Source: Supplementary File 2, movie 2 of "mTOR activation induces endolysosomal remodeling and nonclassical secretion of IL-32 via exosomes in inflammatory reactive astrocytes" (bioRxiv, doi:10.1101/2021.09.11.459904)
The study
The authors grow astrocytes from human induced pluripotent stem cells (iAstrocytes), treat them with the inflammatory cytokines IL-1α+TNF+C1q or with vehicle, and examine the endolysosomal system.

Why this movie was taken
To look directly at LAMP1-positive vesicles near the plasma membrane of live cells, using TIRF microscopy, which lights only a thin layer next to the coverslip. Red should be a LAMP1-mCherry fusion marking endolysosomal membranes (the methods name the construct as FIRE-pHLy); green should be LysoTracker Green, a dye that accumulates in acidic compartments; overlap looks yellow. One panel, with a white arrow added by the authors. Full recordings lasted 120 s at 100 ms exposure per channel, with a 100x objective. The snippet's frame interval, scale and treatment (vehicle or cytokines) are not stated, and there is no caption.

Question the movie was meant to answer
How do the red and green signals of individual vesicles near the plasma membrane behave over time?

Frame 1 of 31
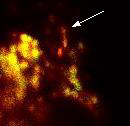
This is part of a human iPSC-derived astrocyte, where endolysosomes lie close enough to the coverslip to be lit by TIRF. LAMP1-mCherry marks their limiting membrane, whether or not the lumen is acidic. LysoTracker is trapped by protonation inside compartments that the V-ATPase proton pump keeps acidic, so a vesicle carrying both signals is an acidified late endosome or lysosome. In other cells, such organelles move along microtubules, fuse with and bud from one another, and can fuse with the plasma membrane. The movie asks whether individual vesicles keep, lose or separate the two signals. Full fusion should release LysoTracker and spread LAMP1 into the plasma membrane; a transient pore could release dye while LAMP1 stays; a vesicle leaving the TIRF layer should dim in both. By the clock of the wider recording, frames are 0.57 s apart.

Most endolysosomes crowd into a main cluster. A smaller peripheral chain runs along the cell's flank down to a dark, vesicle-free oval, probably the nucleus. Strong overlap suggests that both groups are largely acidic. Between them, near the arrow, lie two LAMP1-rich bodies that differ: a compact one with little LysoTracker, and an elongated one whose end facing the compact body carries clearly more, so it is at least partly acidic. The elongated one could be a tubule or a moving vesicle blurred during exposure. One frame cannot show fusion, and the treatment is unknown.

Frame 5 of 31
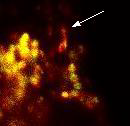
The compact, LysoTracker-poor LAMP1 vesicle moves most of its own length in about 2.3 s toward the elongated structure beside the arrow, closing the gap gradually until the two touch by the current frame. This short, directed approach suggests transport along a shared track, probably a microtubule, though tethered drift could look the same. Contact could precede docking, a kiss-and-run exchange or fusion, all of which occur between late endosomes and lysosomes in other cells [PMC8186482], but at this resolution two abutting membranes look like one, so fusion is not shown. The elongated structure largely holds its place and length, which weakens my earlier idea of motion blur and favours a tubule or a row of small carriers. The partners still differ: the vesicle remains LysoTracker-poor, while the structure's contacted end stays dual-labelled, so a poorly acidified body is meeting a more acidic one.

In the peripheral chain, acidic vesicles shift and resolve into separate bodies, and the one at its inner end becomes compact and brighter in both markers, probably by moving closer to the membrane. No vesicle shows the LysoTracker loss with LAMP1 spread expected of full exocytosis.

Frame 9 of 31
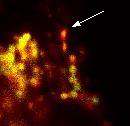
The LAMP1 vesicle that had reached the elongated structure near the arrow does not stay at the contact point. The LysoTracker-poor signal shifts from the structure's lower end to its far end, with the largest step two frames after contact, and by the current frame two bodies stand apart: a larger, brighter one near the arrow and a slimmer, shorter one behind it. The simplest reading is that the vesicle slid past its partner along a shared track, probably a microtubule. Transient fusion followed by fission, or a tubule pinching in two, could give the same sequence. Either way, the earlier contact did not become a lasting merger. The leading body's LysoTracker roughly doubles relative to LAMP1 in the last frame, just after it passed its more acidic partner, so exchange of contents or acidification is possible. The trailing body simply keeps the dual labelling that end already had.

A LAMP1-rich vesicle gradually brightens at the arrow-facing end of the peripheral chain, probably by entering the TIRF layer. The chain's inner-end vesicle dims slightly without spreading LAMP1, more like retreat from the membrane or bleaching than exocytosis.

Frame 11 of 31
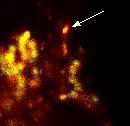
The two LAMP1 bodies near the arrow are separating and now differ in LysoTracker. The leading one advances toward the arrow in small steps and becomes more compact. Its LysoTracker is now about three times its level of three frames earlier relative to LAMP1, with most of the rise already made by the previous frame, while a LAMP1-rich fringe remains around the core. The trailing body slips slightly backward, lengthens and becomes somewhat more LAMP1-dominated. The widening gap further argues against a lasting merger and fits one vesicle being carried off along a track, or two products of a fission parting. The leader's LAMP1 stays nearly constant while LysoTracker climbs, so movement closer to the membrane does not easily explain the gain. Proton pumping or arrival of acidic contents would fit. Simple transfer from the trailing body is probably not enough, because the LysoTracker of the pair together rises too.

At the arrow-facing end of the peripheral chain, LysoTracker-rich signal replaces the LAMP1-rich vesicle within one frame, with LAMP1 briefly displaced beside it. An acidic neighbour probably moved into that position, though rapid acidification is not excluded. No vesicle shows the signature of full exocytosis.

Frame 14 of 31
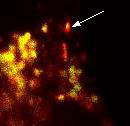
The leading vesicle beside the arrow loses part of its LysoTracker. Over three frames, about 1.7 s, its LysoTracker falls by nearly a third while its LAMP1 stays almost constant, and it creeps only slightly farther and stays compact. It is still dual-labelled, only less so. The LysoTracker gain in my last note was therefore not fully kept. Steady LAMP1 makes retreat from the membrane a poor explanation. Proton leak, or dye escape through a brief fusion pore, could explain the drop, and LAMP1 does not visibly spread, so full exocytosis is not shown. The trailing body continues to lengthen into a thin, beaded, LAMP1-rich structure, about half as long again as three frames ago. Its arrow-facing end holds still while its far end grows away from the leader, suggesting a tubule drawn out along a track or several small carriers in line.

A new vesicle appears between the main cluster and the leader, LAMP1-rich at first and clearly LysoTracker-positive one frame later. It probably rose into the TIRF layer already acidic, since acidification in place would not explain its sudden LAMP1 signal. In the peripheral chain, the arrow-facing end forks as acidic neighbours separate.

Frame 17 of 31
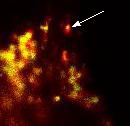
The trailing LAMP1 structure near the arrow collapses along its own axis. It stays long and thin for one more frame, then shortens within about 1.1 s to roughly three-fifths of its length and becomes thicker. Its arrow-facing end draws back while the far end holds its position, and neither LAMP1 nor LysoTracker spreads around it. This favours a tubule under tension that lost its pull at that end and recoiled, or was hauled back; in other cells, lysosomal tubules extend by kinesin and retract by dynein [PMC11188082]. Carriers bunching up, or part of the structure tilting out of the TIRF layer, could look similar. It makes my alternative of several independent carriers in line less likely.

The leader barely moves, as if paused or tethered. Its LysoTracker decline levels off, leaving a dual-labelled core above a LAMP1-rich base, so the earlier drop was partial. The acidic vesicle that recently appeared between it and the main cluster changes shape, and a faint LAMP1-rich streak appears beneath it, possibly a tubule or a passing carrier. In the peripheral chain, the inner-end acidic vesicle moves inward and separates, keeping both markers, so it is transported without losing acidity.

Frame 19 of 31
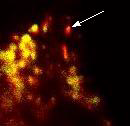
An acidic endolysosome leaves the tip of the main cluster and moves outward. It is still joined to its neighbours at first, then clear of them within two frames. It keeps strong LAMP1 and LysoTracker signals, so it travels without losing acidity. Motor pull along a microtubule is likely; fission from a neighbour is possible, but crowding hides where the membranes part.

The vesicle just beyond it turns LAMP1-dominated for one frame, then compact and dual-labelled again, too fleeting to call deacidification. The LAMP1-rich streak that lay beneath it now lies above, so a poorly acidified carrier probably passed by.

The recoiled LAMP1 structure partly re-extends: its arrow-facing end advances while the far end draws in slightly, and it thins. This supports a tubule pulled again by motors, though tilting into the TIRF layer remains possible. The leader stays put, but in the current frame its LysoTracker falls a second time, by more than a quarter, with LAMP1 unchanged. That again points to a change in the lumen, such as proton leak or dye escape, rather than departure from the TIRF layer.

The inner-end vesicle creeps farther inward and fades in both markers without LAMP1 spread, suggesting retreat from the membrane rather than exocytosis.

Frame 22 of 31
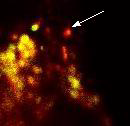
The acidic vesicle beyond the main cluster abruptly loses its LysoTracker signal between two frames, leaving only a faint LAMP1 body near the same place. Dye can escape this way through a fusion pore. But most of its LAMP1 fades too, with no visible halo spreading into the plasma membrane, so retreat from the TIRF layer fits at least as well. It may also have moved off or merged with its neighbour, exposing a separate weak carrier.

The endolysosome that left the cluster pauses. It stays strongly acidic and elongates outward, and a LAMP1-rich extension then appears on its far side, possibly a tubule pulled out by a motor, or a passing carrier.

The leader is now plainly LAMP1-dominated. Its LysoTracker settles near its lowest level while its LAMP1 is as strong as before or stronger, so it probably became less acidic, or lost dye, without leaving the lit layer. This is the clearest dissociation of the two markers so far, though no LAMP1 halo forms. The leader also backs slightly away from the arrow, while the trailing structure holds its place and length, so its re-extension stalled. In the peripheral chain, a central acidic vesicle brightens in both markers, probably nearing the membrane.

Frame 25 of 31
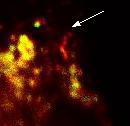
The leading LAMP1 vesicle beside the arrow loses its compact shape and draws back toward the trailing structure. It slims along their shared axis, becomes a dim hooked remnant a frame later, and is now a faint strand meeting the trailing structure's near end. That structure also swings its near end toward the main cluster and stays bright. Reversed motor pull stretching the leader into a tubule would fit, and renewed contact strengthens the case for a common track; fusion of the two is possible but unresolved. The leader's own LAMP1 dims by nearly half, yet the LAMP1 of the two bodies together hardly changes, so the membrane is redistributed between them rather than lost to the plasma membrane or to depth. LysoTracker, already low in the leader apart from a small rebound as it began to retreat, is nearly absent from the strand.

The faint LAMP1 body left where the acidic vesicle vanished largely disappears within one frame, without spreading. The endolysosome that left the cluster stays rounded and acidic for two frames, then shifts outward and shrinks. LAMP1 reappears on its far side, perhaps an extension, though motion between sequential exposures could offset the markers.

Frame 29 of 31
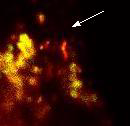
The remnant of the leading LAMP1 vesicle is probably drawn into, or onto, the trailing structure. Its strand still meets that structure's near end for one frame, with a small body at its tip back near the leader's old position, then vanishes as that end thickens and brightens, without a LAMP1 halo. The LAMP1 of the pair together does not fall, so membrane was gathered in rather than lost. Fusion or retraction of a shared tubule would fit; close overlap is not excluded. The thick end gains LysoTracker for two to three frames, then slims to a LAMP1-dominated, kinked tubule, so any acidic contribution is not retained. This makes full exocytosis of the leader unlikely.

The endolysosome that left the cluster moves farther outward and loses nearly half its LysoTracker within one 0.57 s frame, while its LAMP1 holds. It looks double, fades in both markers, then brightens in both, with LysoTracker still only about half its former level relative to LAMP1. The fade and rebound suggest movement out of and back into the TIRF layer, but depth cannot explain the first selective drop. Proton leak, a transient pore or separation from an acidic partner could.

Between the cluster and the tubule, a second small LAMP1-rich body parts from a faint one already there, with faint LAMP1 between them, perhaps carriers or a thin tubule.

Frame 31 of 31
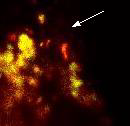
The endolysosome that left the cluster is still acidic. It holds its place, and its LysoTracker recovers relative to LAMP1 within one frame and stays up in the next, though only to about two-thirds of the level it had before its abrupt drop. Its loss of LysoTracker is therefore at least partly reversible, which makes full exocytosis unlikely. A brief proton leak or transient pore followed by re-acidification would fit, as could two partners with different contents rearranging within the TIRF layer.

The LAMP1 tubule draws in slightly at its near end, which broadens sideways while the far end stays put. It remains LysoTracker-poor, as expected of an anchored tubule relaxing, though tilt is possible. The two small LAMP1-rich bodies stay apart. Beside the cluster's tip, a vesicle brightens in LAMP1 but not in LysoTracker, and a faint LAMP1-rich body appears just beyond the tip in the current frame, so poorly acidified carriers are probably entering the lit layer there.

The snippet ends without a convincing loss of LysoTracker with LAMP1 spreading into the plasma membrane. It shows mobile endolysosomes of differing acidity, but with treatment unstated it cannot reveal what the cytokines do.

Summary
LAMP1-mCherry marks endolysosomal membranes, and LysoTracker collects where V-ATPase keeps the lumen acidic. In this astrocyte a largely acidic cluster, and a peripheral chain running down to the probable nucleus, remained throughout, while a few vesicles between and around them moved independently. By the wider recording's clock, frames are 0.57 s apart and the snippet lasts about 17 s.

By frame 5, a LysoTracker-poor vesicle touched a partly acidic, elongated LAMP1 structure, and by frame 9 two bodies stood apart. The leader's LysoTracker tripled relative to LAMP1 over frames 8–11, then fell in two steps, by frame 14 and at frames 19–20, while its LAMP1 held. The trailing structure lengthened, recoiled by frame 17 and partly re-extended by frame 19, probably as a tubule pulled by motors. The leader thinned and withdrew toward it by frame 25, and by frame 27 its strand had gone as the tubule's near end thickened.

An acidic endolysosome left the cluster by frame 19. Its LysoTracker dropped by nearly half at frame 26 and partly recovered by frame 31. Another acidic vesicle vanished at frame 20, leaving a faint LAMP1 body that faded by frame 23. In the chain, the inner-end vesicle separated by frame 17 and later faded.

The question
The movie answers partly. LAMP1 and LysoTracker usually travel together, but their balance can change within seconds in individual vesicles. The arrowed leader shows this best: from frame 11 to 20 its LysoTracker fell by about two-thirds while LAMP1 barely changed, which neither departure from the TIRF layer nor bleaching explains. Proton leak or dye escape through a transient pore would fit; in rat astrocytes, reversible exocytosis, closing within 15 s, predominates over full fusion [PMC7391398]. Full exocytosis is not supported: no LAMP1 halo appeared, and the leader's LAMP1 was gathered into its neighbour, with their combined signal undiminished. The vesicle lost at frame 20 dimmed in both markers, fitting departure from the TIRF layer. The nuclear shadow suggests the lit layer may be deeper than strict TIRF, so being visible does not prove contact with the plasma membrane. Treatment is unstated, so no cytokine effect can be judged.

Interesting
The trailing LAMP1 structure grew at its far end (frames 11–14), then recoiled and partly re-extended at its near end (frames 15–19). It could be a tubule involved in membrane sorting or lysosome reformation; in other cells kinesin extends such tubules and dynein retracts them [PMC11188082]. I am moderately confident of a tubule, less of its function. Microtubule labelling with kinesin or dynein inhibition would test this.

The leader's LAMP1 seemed to pass into that tubule (frames 25–29). The wider recording cautions against lasting fusion: about 1.7 s after the snippet ends two bodies stand apart again, and both then fade. Transient contact, overlap or a shared tubule remain possible. Photoactivating LAMP1 on one partner would show whether membrane transfers.

LysoTracker rose and fell in the leader, and dropped and partly recovered in the departed endolysosome, whose LysoTracker share returns nearly to its former level within about 4 s after the snippet. I am moderately confident that these changes are real and partly reversible, but not of their cause. Simultaneous two-channel imaging, a ratiometric luminal pH readout and bafilomycin could separate pH change from dye loss, with TIRF plus widefield tracking depth.

